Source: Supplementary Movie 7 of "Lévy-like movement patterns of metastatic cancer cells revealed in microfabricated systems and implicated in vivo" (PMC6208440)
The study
The authors track single cancer cells of low and high metastatic potential, on narrow adhesive tracks in vitro and in tumours in living mice, and analyse their paths statistically.

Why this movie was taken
It is the live-tumour recording for B16-F0 mouse melanoma cells, the line of low metastatic potential; a companion movie shows B16-F10, the highly metastatic line. Cells were injected into mouse dermis under a dorsal skin-fold chamber and imaged by multiphoton microscopy 7 days later. Top panel: tumour cell nuclei (Histone-2B/mCherry, shown green), collagen fibres (second-harmonic generation, blue) and blood vessels (70 kDa dextran/AlexaFluor 750, red). Bottom panel: the tracked cell trajectories building up over time in assorted colours, same field. The strip below marks zones 1 to 4, with zone 1 nearest the tumour mass. The printed clock runs from 00:00 to 02:40 h over 33 frames, about 5 min apart. Scale bar 100 µm.

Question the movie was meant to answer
How do individual B16-F0 cells move within living skin, and does their movement differ with distance from the tumour mass?

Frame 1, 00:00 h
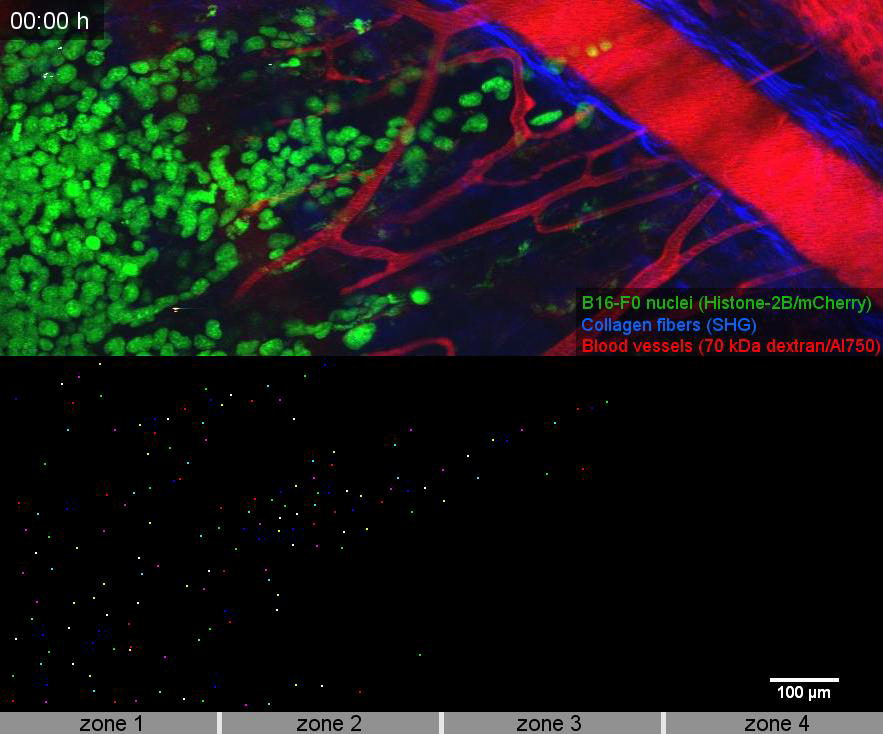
B16-F0 melanoma cells, seven days after injection, have formed a tumour in living mouse dermis and now border tissue they could invade. Melanoma cells generally move by coupling actin protrusion and actomyosin contraction to adhesion on the matrix, often following collagen bundles, vessel walls or other gaps that need little remodelling. The nucleus, large and stiff, can limit passage through tight spaces. Histone-2B/mCherry marks only that nucleus, so protrusions, cell bodies and unlabelled host cells go unseen, and motion must be read from nuclear displacement.

The tumour is already unevenly spread: nuclei crowd zone 1, while a tongue of cells crosses zone 2 and thins to a loose file in zone 3. The file reaches a collagen-lined vessel over 100 µm wide, where its outermost nuclei overlap the dextran; whether they lie above, below or inside the vessel is unresolved. Zone 4 holds no tracked cells. Narrower chains leave the mass elsewhere, and one leading nucleus beside a small vessel is elongated, perhaps through confinement or alignment. Dextran fills the large vessel and its branches, so the tissue is perfused; faint haze at the tumour edge may be leakage or out-of-focus vessel.

This arrangement suggests earlier outward spread, but growth could also have contributed. Trajectories are still single points, so speed, persistence and any difference between zones remain to be seen.

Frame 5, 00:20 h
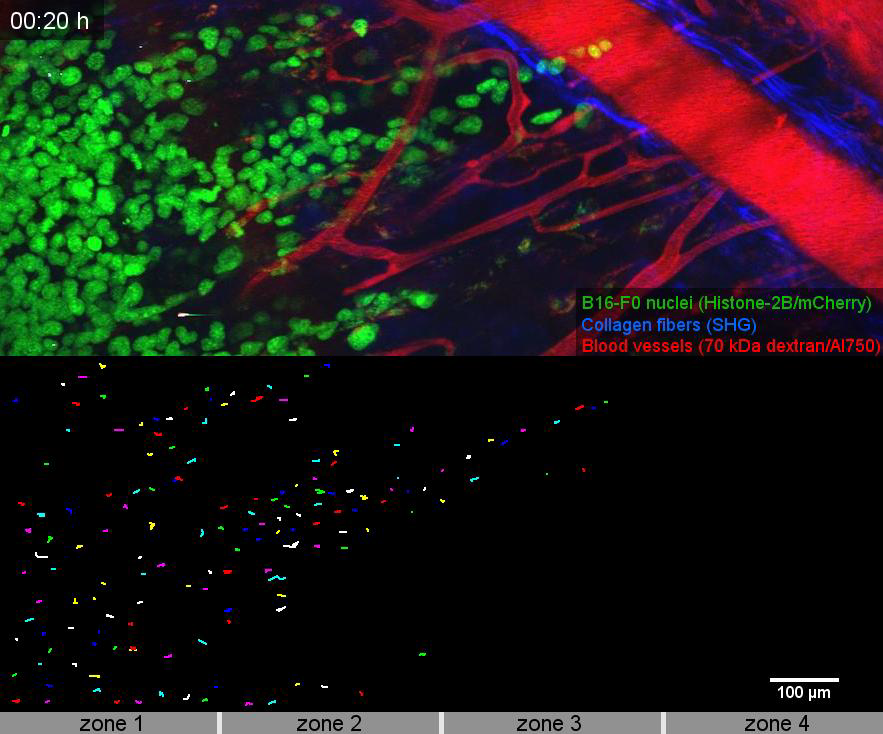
B16-F0 cells mostly hold their places over these 20 minutes: the tongue and the narrow chains keep their order, and no nucleus advances into zone 4. Most trajectories span less than about one nuclear diameter. Many in zones 1 and 2 gained much of that length in the first five minutes as similar sideways dashes. Vessels near the mass shifted 4-6 µm outward in that same step, while vessels beside the zone 3 file shifted about 2 µm the opposite way. The tissue itself therefore deformed, and these dashes are not evidence of crawling. A few longer, bent paths at the base of the tongue, up to about 25 µm, are better candidates for active movement.

The elongated leading nucleus beside the small vessel barely moves relative to it, so its shape need not mean fast migration; the cell may be aligned or wedged. Bar-shaped chromatin in a few cells of the mass could be metaphase plates, but no separation is seen.

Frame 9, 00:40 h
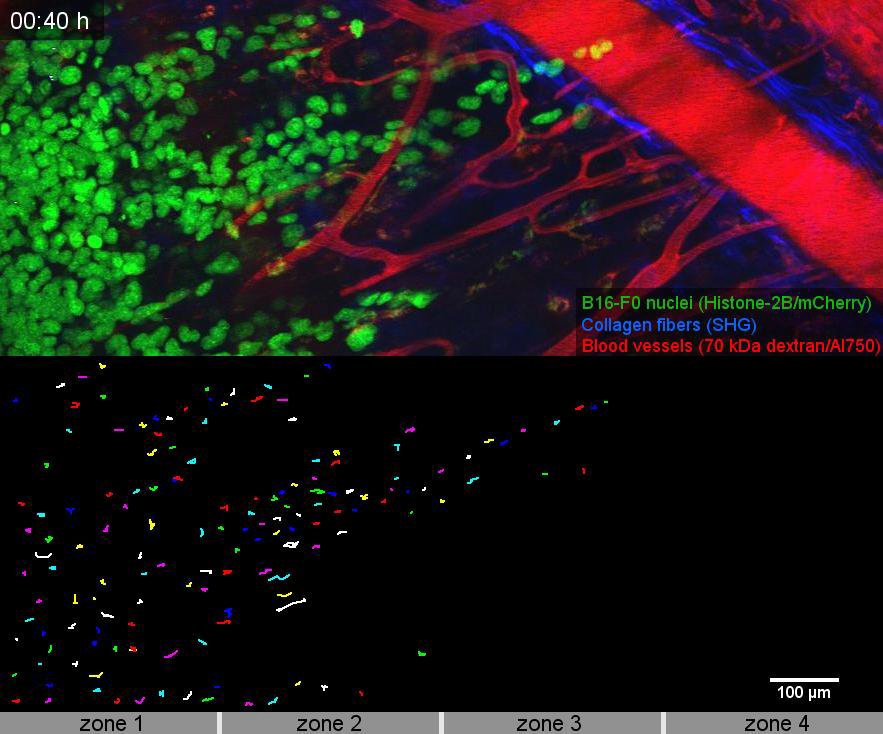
One B16-F0 cell at the base of the tongue, in zone 2, now probably migrates, while most of the tumour stays put. Its nucleus is tracked away from the mass, roughly along a small vessel, adding about 30 µm in 15 minutes (near 2 µm/min) and then pausing. Neighbouring nuclei and the vessel do not shift with it, which argues against tissue displacement, although a tracking swap between adjacent nuclei could mimic such a run. A vessel border can offer a low-resistance path in other tumours; here guidance is only a guess.

Most other cells gain little net distance, with short back-and-forth or bent steps suggesting cells held by neighbours or matrix. The zone 3 file keeps its order, its elongated nucleus shifts only a few micrometres, and zone 4 gains no cells. Distance from the mass alone therefore does not yet predict motility. One bar-shaped chromatin figure in the mass persists without separating, so metaphase remains possible but unproven.

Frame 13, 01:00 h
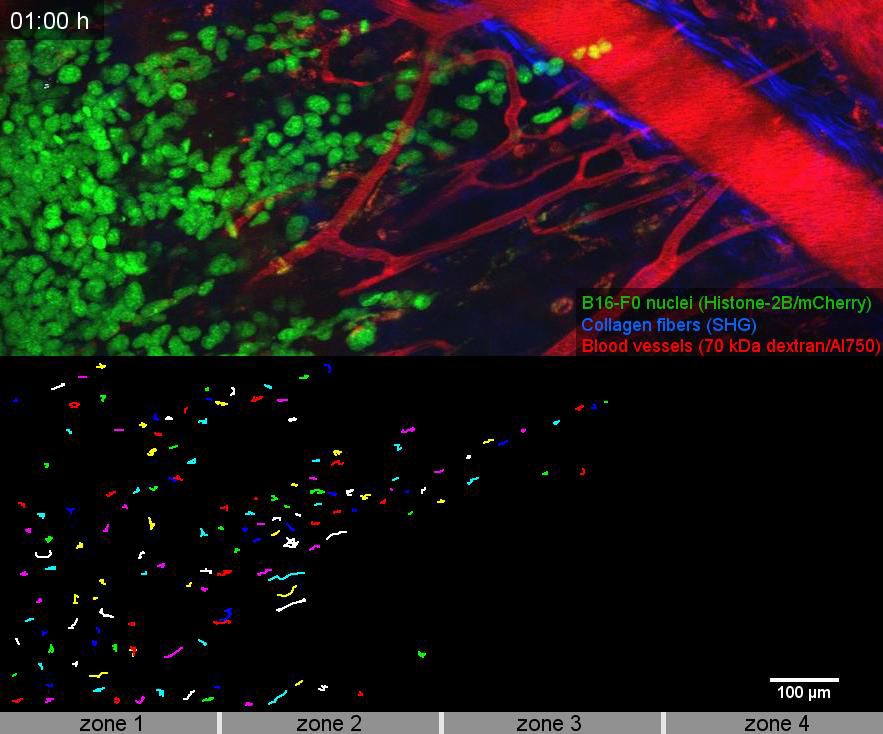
A cell in the outer part of the mass divides. Its bar-shaped chromatin plate, held unseparated until 00:55, is replaced at 01:00 by two compact bright bodies on opposite sides of its former position, nearly 30 µm apart. A single five-minute step fits anaphase, in which spindle forces pull sister chromatids apart quickly after a long metaphase. A second bar appears near the first by 00:50 and becomes broader and less distinct by 01:00; no daughter pair is resolved there.

Movement remains local and uneven: a few cells at the base of the tongue in zone 2 shift while most others are held in place. One neighbour of the earlier runner is tracked roughly 20 µm further from the mass, averaging near 1 µm/min, and its nucleus comes to overlap that of a second cell, which adds a shorter step outward. The runner itself adds almost nothing, which suggests bursts and pauses rather than sustained invasion. Another zone 2 cell extends its track about 15 µm back toward the mass, while nearby vessels drift only 1-3 µm the same way, so active cells do not share one outward direction.

The zone 3 file barely changes and zone 4 stays empty, so the leading cells are still not the fastest.

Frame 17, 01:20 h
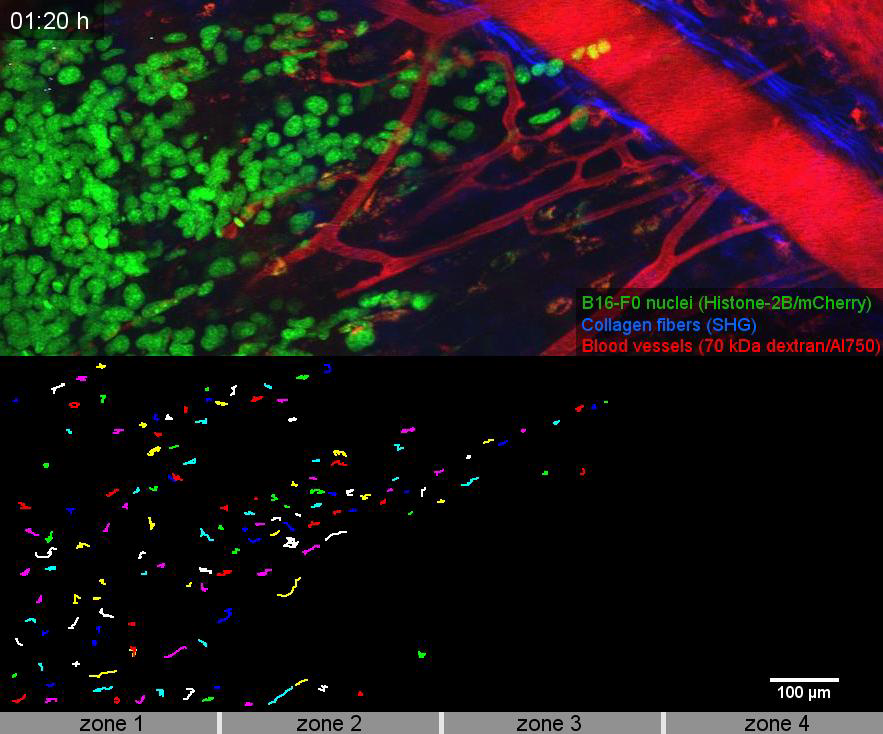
Most B16-F0 cells remain confined, and the active group at the base of the tongue in zone 2 yields less evidence of invasion than its early runs suggested. One cell adds roughly 10-15 µm in a bent path beside the small vessel, under 1 µm/min. Two of its neighbours' long tracks end, one by 01:05 and the other by 01:15. The first cell's nucleus had come to overlap this migrant's and is no longer separable, so its fate is unknown. The second, the early runner, still shows a nucleus against the vessel edge, within a few micrometres of where its run stopped; it has probably arrested rather than died.

Mottled bodies among the small vessels, which earlier showed mainly nuclear-channel signal, now carry dextran as well. Mouse dermal perivascular macrophages take up blood-borne dextran (PMC4961461), so these are probably host macrophages, though no macrophage marker is present.

A compact, bright bar of H2B signal appears beside the vessel's end by 01:15 and persists at 01:20. This could be a metaphase plate seen edge-on, or condensed chromatin in a dying cell; its single width and lack of a daughter pair leave this open. The adjoining rounded dextran patch could be a vessel cross-section, leakage or another dextran-laden cell.

The zone 3 file holds its order and zone 4 gains no cells, so proximity to the large vessel still does not coincide with faster movement.

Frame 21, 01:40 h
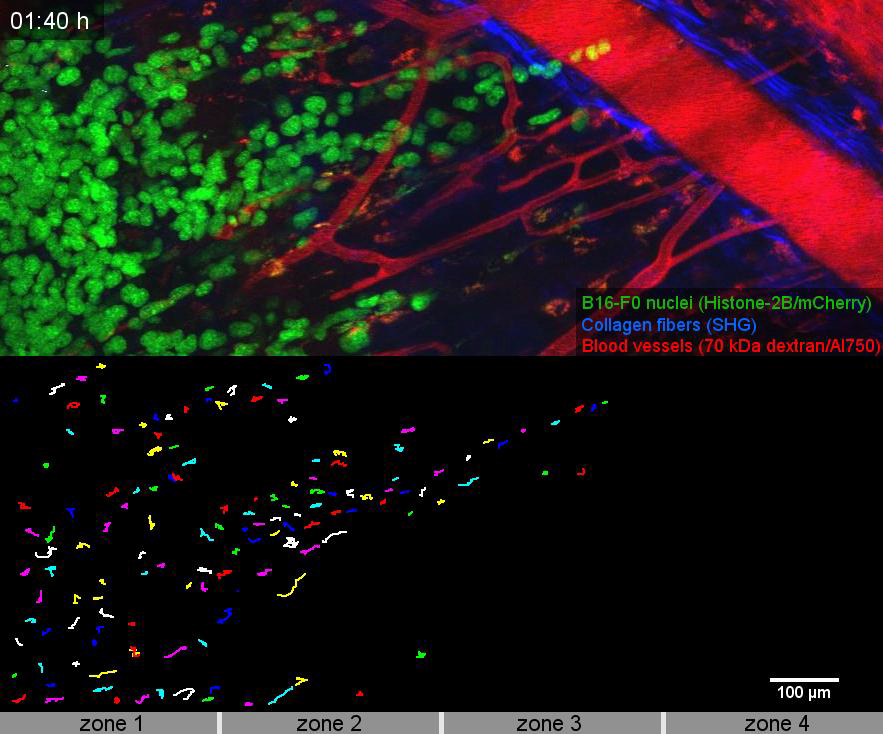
The tissue around the tongue is being drawn back toward the mass, and B16-F0 cells are largely carried with it. Small vessels beside the tongue and the zone 3 file move about 3-4 µm inward in these 20 minutes, and those beside the file have moved roughly 12-17 µm since the start. Tracks in the file also point inward, not outward. One zone 3 track has reached about 28 µm inward, more than the vessels nearby, so part of its path may be active. Contraction by tumour or host cells could pull the tissue, but swelling or relaxation under the chamber would look similar.

Against this drift, the zone 2 cell beside the small vessel still gains about 7-10 µm outward, slower than before. Another cell near the zone 1-2 border adds roughly 10-15 µm in a hooked path turning toward the mass, probably a local rearrangement. Zone 4 stays empty.

The bright H2B bar beside the vessel persists to 01:25, becomes more compact by 01:30-01:35 and dims by 01:40. No daughter pair appears, so this weakens but does not exclude metaphase; a rotating plate, dying chromatin or loss of focus would fit.

One capillary branch near the large vessel loses dextran and ends bluntly by 01:30 while adjoining branches stay sharp. A plug of blood cells excluding dextran, a narrowed lumen or a small local depth change could explain this.

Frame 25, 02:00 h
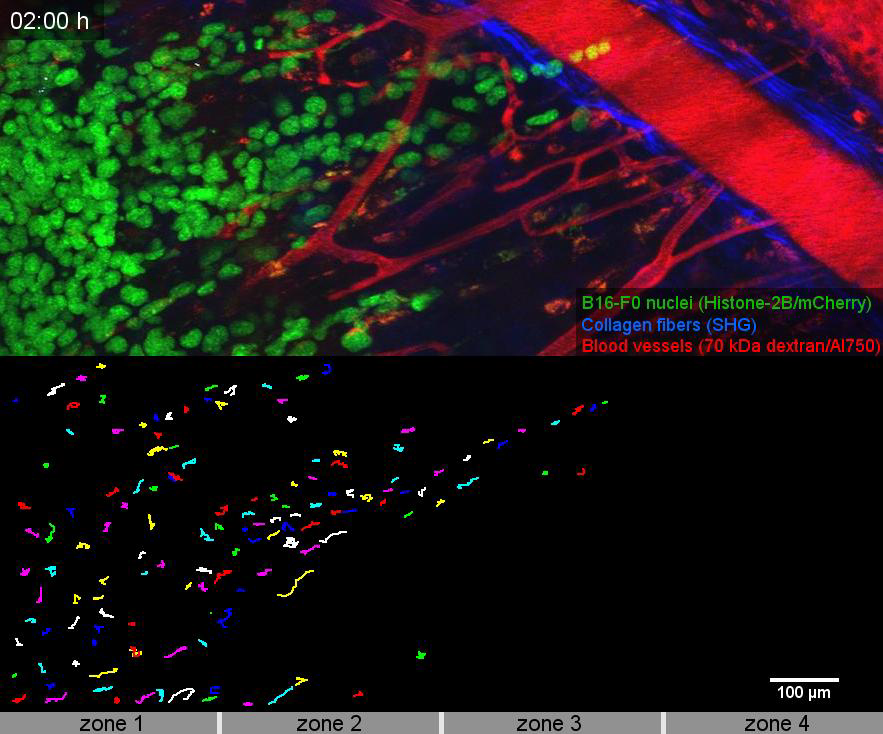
One B16-F0 cell beside the small vessel in zone 2 accelerates outward. Its nucleus hardly moves until 01:50, then advances about 14 µm by 02:00, near 1.4 µm/min, while the adjacent vessel shifts by about a micrometre or less. That contrast supports active movement. The nucleus lengthens roughly along the path by 01:50, just before the run; pulling by the cytoskeleton or squeezing through a gap could deform it this way, though rotation could also change its profile.

Few other cells gain ground. The zone 3 file keeps its order, the drift of its vessels toward the mass nearly stops, and zone 4 stays empty, so movement still varies more between individual cells than with position. A hooked zone 1 track disappears, leaving that cell's fate unknown.

In a capillary loop at the tongue's upper edge, the upper arm becomes strongly dextran-filled by 02:00 while the lower arm breaks into segments. Opposite changes in connected arms fit rerouted flow or passing blood-cell plugs better than a single focus shift, although a local depth change remains possible.

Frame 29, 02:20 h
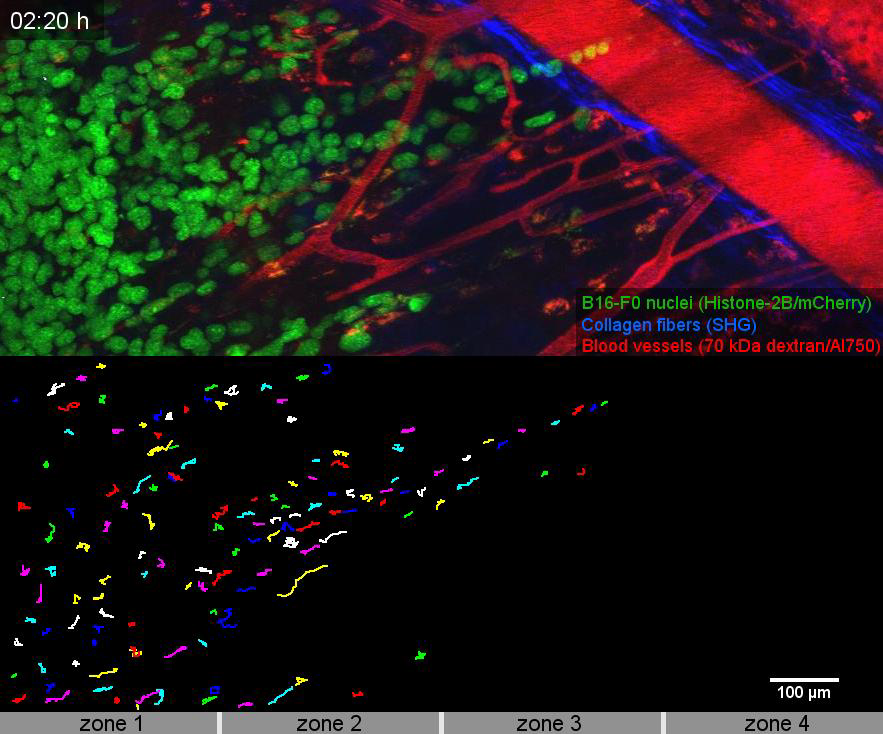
Cell division and migration proceed together: a cell deep in zone 1 divides, one in the tongue enters mitosis, and the zone 2 migrant slows again. In zone 1, a thick bright chromatin mass gives way at 02:05 to two roughly parallel bars about 22 µm apart. They curve and shorten as a separate pair through 02:20, as sister chromatid sets do in anaphase and telophase. In the tongue, a nucleus brightens by 02:10 and forms a ring with a dark centre by 02:15, consistent with condensed chromosomes in prometaphase or a metaphase plate seen from the pole.

Beside the small vessel, the migrant gains roughly another 14-19 µm. Its nucleus covers about 10 µm by 02:10 and only 4 µm in the next ten minutes, so its fast spell is ending. The path now spans about 80 µm, still outward along the vessel, so this one cell shows real persistence. Near the zone 1-2 border another cell steps outward by 10-15 µm, while one in upper zone 1 moves sideways to a similar extent.

The zone 3 file stays nearly fixed and zone 4 empty, so the leading position still does not mark the most motile cells. One looped zone 1 track ends by 02:10, leaving that cell's fate unknown.

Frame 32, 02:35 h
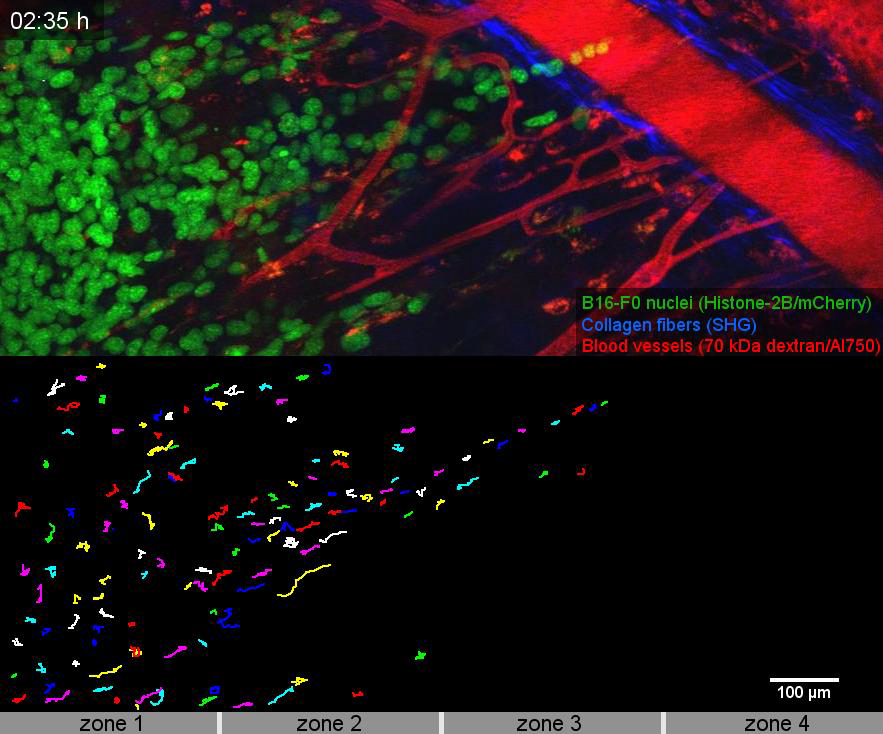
Two zone 2 cells are caught in mitosis. In the tongue, the ringed nucleus resolves at 02:30 into two bright bodies, which lie about 23 µm apart by 02:35, as expected if sister chromatids have separated. Beside the small vessel, a dim rounded nucleus becomes coarse by 02:25, then a narrow bright bar from 02:30, consistent with chromosomes condensing and aligning on a metaphase plate. Cells outside the dense mass are therefore still proliferating, so division as well as migration can enlarge the tongue.

The zone 2 migrant returns to stop-and-go movement, adding no more than about 7 µm in 15 minutes. A neighbour nearer the mass gains about 10-15 µm outward, mostly by 02:25-02:30, and then settles. Because the two cells step at different times, movement of the whole tissue is an unlikely cause. Probably each cell alternates between gaining traction and being held by matrix, neighbours or its own nucleus, but adhesions and actin are unlabelled.

Most other cells stay confined. The zone 3 file holds its place and zone 4 remains empty.

The upper arm of the capillary loop at the tongue's edge fades by 02:25, while the lower arm regains a continuous line of dextran by 02:35. Flow may be switching between arms, though a local depth change is not excluded.

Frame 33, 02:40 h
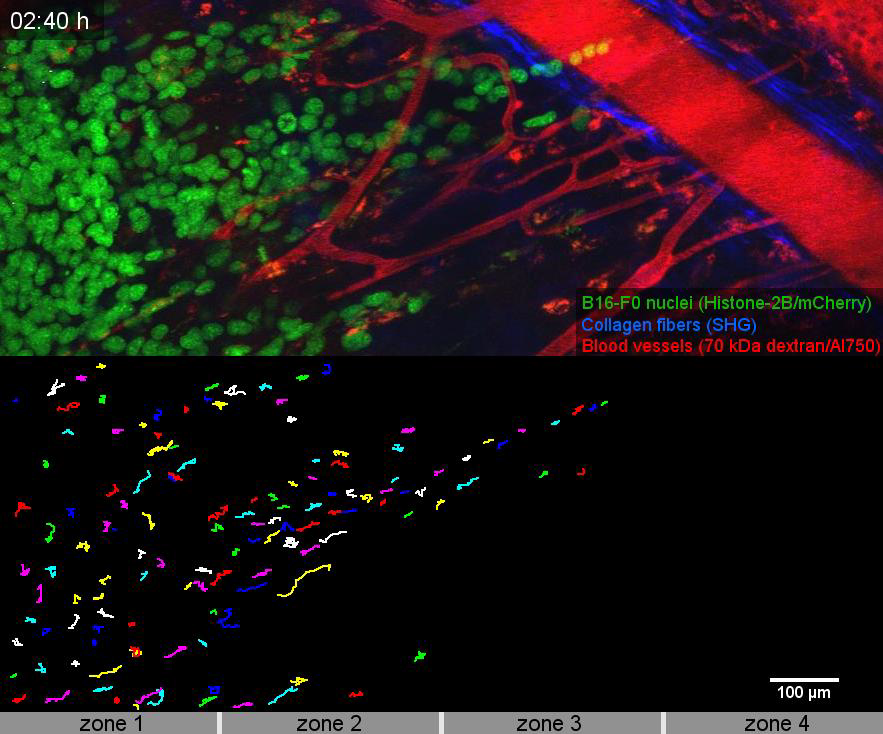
Mitosis, rather than migration, is the clearest activity in these last five minutes. The separated chromatin bodies in the tongue move further apart, to about 31 µm, and the lower one dims. The bar beside the small vessel persists, consistent with a metaphase plate that has not yet split. Another zone 2 nucleus becomes a bright ring with a dark centre, probably early mitosis. The zone 2 migrant adds no clear distance, so it ends in a pause; the zone 3 file and empty zone 4 are unchanged.

The accumulated paths must be read against the tissue, because most vessels beside the tongue and file have shifted roughly 10-20 µm toward the mass. The migrant ends about 85-90 µm outward, a net pace near 0.5 µm/min, and about 100 µm relative to the vessel beside it, so its travel is active. Zone 1 paths are mostly short and variously oriented, perhaps because crowding blocks sustained movement. Many zone 2 paths run along the tongue but end nearer the mass, much as the vessels do, so their alignment is weak evidence for guided migration. Nearly all zone 3 paths also lead inward, typically by about 10 µm, and no more than the vessels around them. Most of those cells are therefore carried along with the tissue, with little movement of their own; few are tracked, so weak motility and physical restraint cannot be separated.

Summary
B16-F0 cells in this dermis formed a dense mass with a tongue of cells and a thin file overlapping a large perfused vessel. That layout existed at 00:00 and barely changed by 02:40. Only H2B-labelled nuclei are seen, so actin traction and adhesion are inferred. The tissue itself moved: vessels near the mass jumped 4-6 µm outward in the first five minutes, then most vessels beside the tongue and file drifted back, ending about 10-20 µm nearer the mass than at the start. Much of the short, shared track direction is this displacement.

The clearest active movement was at the base of the tongue. One cell ran about 30 µm by 00:40 and then stopped; its track ended but its nucleus stayed at the vessel edge. Its neighbour travelled 85-90 µm outward, near 0.5 µm/min net, fastest from 01:50 to 02:10, with a final pause. Others went inward, a zone 2 cell by about 35 µm and a zone 3 cell by 25-30 µm, both more than nearby vessels.

The tumour was also dividing. Chromatin separated in zone 1 at 01:00 and 02:05 and in the tongue at 02:30-02:40, and a plate-like bar formed beside the small vessel from 02:30.

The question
B16-F0 cells mostly jiggle locally, a few make intermittent runs, and some divide. The movie answers the distance question only partly. At 02:40 typical track extents are about 20 µm in zones 1 and 2 and 15 µm in zone 3, and zone 4 has no tracked cells. The longest run is in zone 2 (00:40, 01:40, 02:20, 02:40). Zone 3 cells mostly move inward no more than the vessels around them, so movement does not increase away from the mass. In the B16-F10 companion the longest single-cell run, about 150 µm outward, is instead in the outermost populated zone. Few zone 3 tracks, lost tracks, tissue displacement and one 160-minute field per line prevent a firm test.

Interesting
1. Mottled bodies between the vessels show mostly nuclear-channel signal at 00:00, then increasingly overlap dextran by 01:20-02:40; dextran-bright bodies also build up in the B16-F10 field. Mouse dermal perivascular macrophages capture blood-borne dextran (PMC4961461), so host macrophages are likely. Moderate confidence; the early signal could be autofluorescence or tumour debris. Test with a macrophage reporter, an unlabelled-tumour control and z-stacks.

2. Nuclei overlapping the large vessel keep their order from 00:00 to 02:40. They are not carried by flow, so they may lie on the vessel wall or be adherent inside it. High confidence that they stay, low confidence about depth. Test with three-dimensional imaging and an endothelial label.

3. Vessels on the tumour side of the large vessel are drawn toward the mass, while those beyond it show no such consistent shift (00:05, 01:40, 02:40). Tumour or host contractility could pull the tissue, but swelling or relaxation under the chamber could too. High confidence in the displacement, low in its cause. Test by vessel-based drift correction of the tracks, a tumour-free chamber, and myosin inhibition.

